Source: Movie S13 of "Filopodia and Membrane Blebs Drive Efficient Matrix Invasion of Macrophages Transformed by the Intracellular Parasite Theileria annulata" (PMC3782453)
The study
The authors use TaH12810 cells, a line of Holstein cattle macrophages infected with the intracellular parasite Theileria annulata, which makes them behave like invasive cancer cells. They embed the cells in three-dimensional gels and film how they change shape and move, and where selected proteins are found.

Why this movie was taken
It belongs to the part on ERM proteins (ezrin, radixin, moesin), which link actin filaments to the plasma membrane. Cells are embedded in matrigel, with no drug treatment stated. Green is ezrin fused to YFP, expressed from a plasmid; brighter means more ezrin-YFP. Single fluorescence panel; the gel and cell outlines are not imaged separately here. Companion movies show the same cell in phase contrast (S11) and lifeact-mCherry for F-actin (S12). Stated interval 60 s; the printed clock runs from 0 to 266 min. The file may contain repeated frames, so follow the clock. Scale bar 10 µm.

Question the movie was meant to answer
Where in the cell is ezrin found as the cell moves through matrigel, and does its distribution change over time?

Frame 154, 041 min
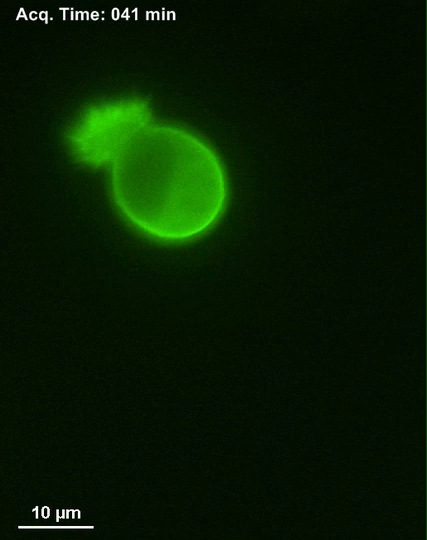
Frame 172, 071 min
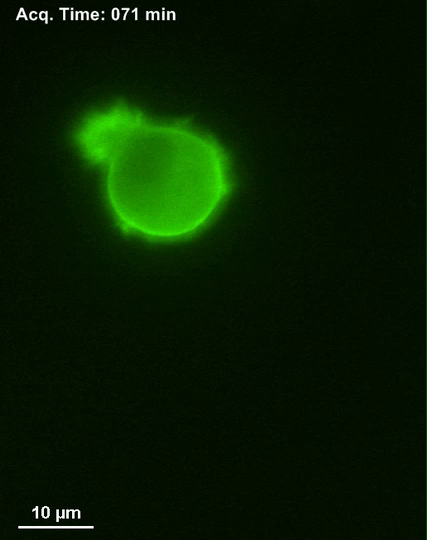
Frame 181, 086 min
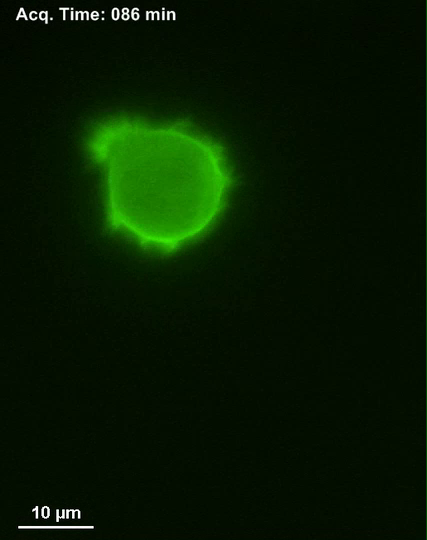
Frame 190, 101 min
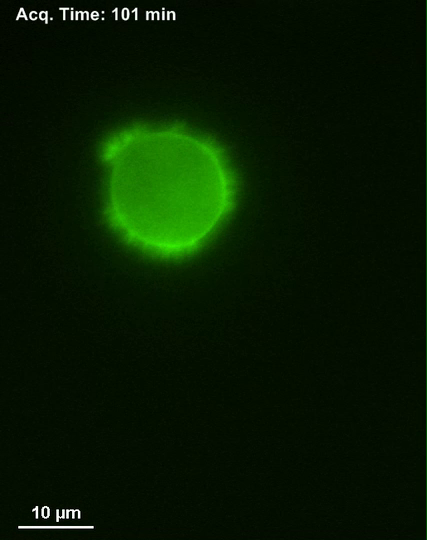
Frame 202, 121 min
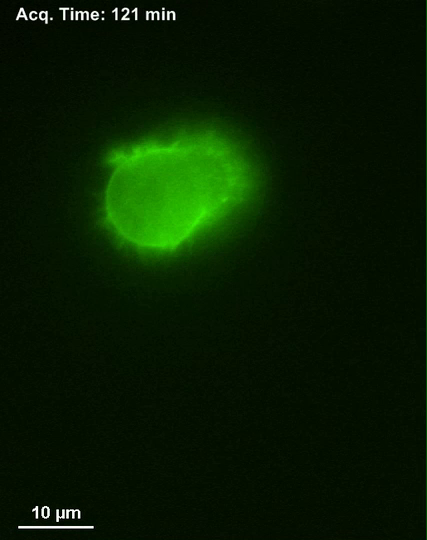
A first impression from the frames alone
A remnant of the mother's lobe persists through division and the daughter's lobe grows from the same place. Seen: the lobe shrinks to a small ezrin-bearing tuft by 101 min, the tuft is still there at 121-141 min on the in-focus daughter, and a new lobe emerges from that side by 166 min. Established in other cells: retraction fibres and residual adhesions can survive mitotic rounding and guide respreading. Inference: this transformed macrophage may carry a positional memory of its front in the matrix, either as residual adhesion or as softened matrix, and one daughter inherits it.

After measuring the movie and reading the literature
Daughter cell regrows its front where mother's was
In one filmed division of a parasite-transformed macrophage in a gel, one of the two daughters pushed out a new lobe about 40 minutes later on the side where the mother had hers, but the small tuft left there did not stand out from other spikes in between, so a memory of position is untested.

The evidence is one division. One of two daughters regrew a lobe on the mother's lobe side; the sister went up-right. The tests needed for a cause (many divisions, matrix or adhesion label, tuft ablation) could not be run, and the one test of the tuft that could be run came out against it.

The Theileria-transformed macrophage starts with a spiky lobe pushed into matrigel at the upper left. From 41 to 116 min it rounds and the lobe shrinks from 64 to about 3 square micrometres, leaving a small ezrin tuft at about 140 deg. Phase contrast shows short spikes over most of the rounded surface, not only there. It divides at about 121 min.

From 126 to 156 min, at 7 of 7 time points, the old lobe sector does not exceed the spikes at the daughter's bottom: ezrin ratio 0.74-1.07, actin 0.48-0.85, with actin clearly lower at 4 of 7. It exceeds only the left flank. Blur from the sister may add to the bottom. Then, between 156 and 166 min, a lobe appears abruptly at the upper left, 5-32 deg from the mother's, starting from two clumps, one at the tuft and one away from it. After drift correction the lobe centroids lie about 1.6 micrometres apart, though my measuring window partly forces agreement. Lifeact and phase images of the same cell agree.

So the return to the same side is seen. A unique remnant that grows into the lobe is not. I narrowly favour reuse of gel that the mother had opened or adhered to, since the paper reports that these cells extend pre-existing cavities and in tunnels seldom work off axis. Against it, no cavity shows at the old lobe during mitosis, and a match this loose would arise by chance roughly 18-27% of the time. An outside cue also remains possible, as the faint trail lies behind both mother and daughter.

I found no mention of host division in the paper, and Figures 3 and 4 show no such result. Respreading into the mother's footprint along retraction fibres is known on flat surfaces; tumour cells in 3D collagen usually withdraw protrusions before dividing. What is left as new is one lobe, in 3D, in one cell. No other movie gave a scoreable division, so no claim extends beyond this one.

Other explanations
1. Coincidence, about 35%. For: n = 1 daughter of 2; a match within 32 deg either way covers 64/360, about 18% by chance, or about 27% if the furrow third of the cortex is barred (my estimate, in projection); competing spikes were as strong or stronger. Against: closeness in place, though the measuring window favours agreement.
2. External cue or gel anisotropy (gradient, trail axis), about 15%. For: the faint trail lies behind both mother and daughter, opposite the lobe. Against: the sister takes another direction.
3. The inherited tuft itself seeds the lobe, as the first reader proposed, about 8%. For: one of two starting clumps is at the tuft; the sector stays brighter than the left flank. Against: tuft loses its lead by 126 min in both channels; the other clump is away from it.
4. Pure imaging artefact, about 2%. For: hand-set circles and blur. Against: three channels agree, drift is small.

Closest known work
Nearest: PMC7614879 (opened in passages). Retraction fibres give mitotic cells a memory of interphase shape and daughters respread into the mother's footprint; oncogenic Ras breaks the fibres and weakens this. Same: post-mitotic return to the mother's place. Differs: MCF10A epithelial cells on a surface, whole outline, many cells. Left as new: one daughter's invasive lobe in a 3D gel in a parasite-transformed macrophage, n = 1.
PMC4872764 (opened in passages): HT1080 and MDA-MB-231 in 3D collagen withdraw protrusions before division (over 95%), mostly without residual actin fibres; protrusions made channels that confine the cell; cites fibroblasts in fibrin that keep a long protrusion. Differs: passages read score division axis, not daughter protrusions.
PMC8257581 (opened in passages): migration guided by a self-made footprint, division blocked.
PMC2946958 (abstract opening only): Theileria partition at host cytokinesis.

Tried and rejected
Inscribed-circle kymograph worked for the mother and failed for the daughter because the sister overlaps; replaced by hand-set circles and jitter. Search for a cavity left by the lobe in flattened phase images: none seen. Repeat divisions in S2, S3, S4: none scoreable. Polar protrusion: lobe about 75 deg off in projection, not favoured; depth unknown. Literature searches for the same event found no match.

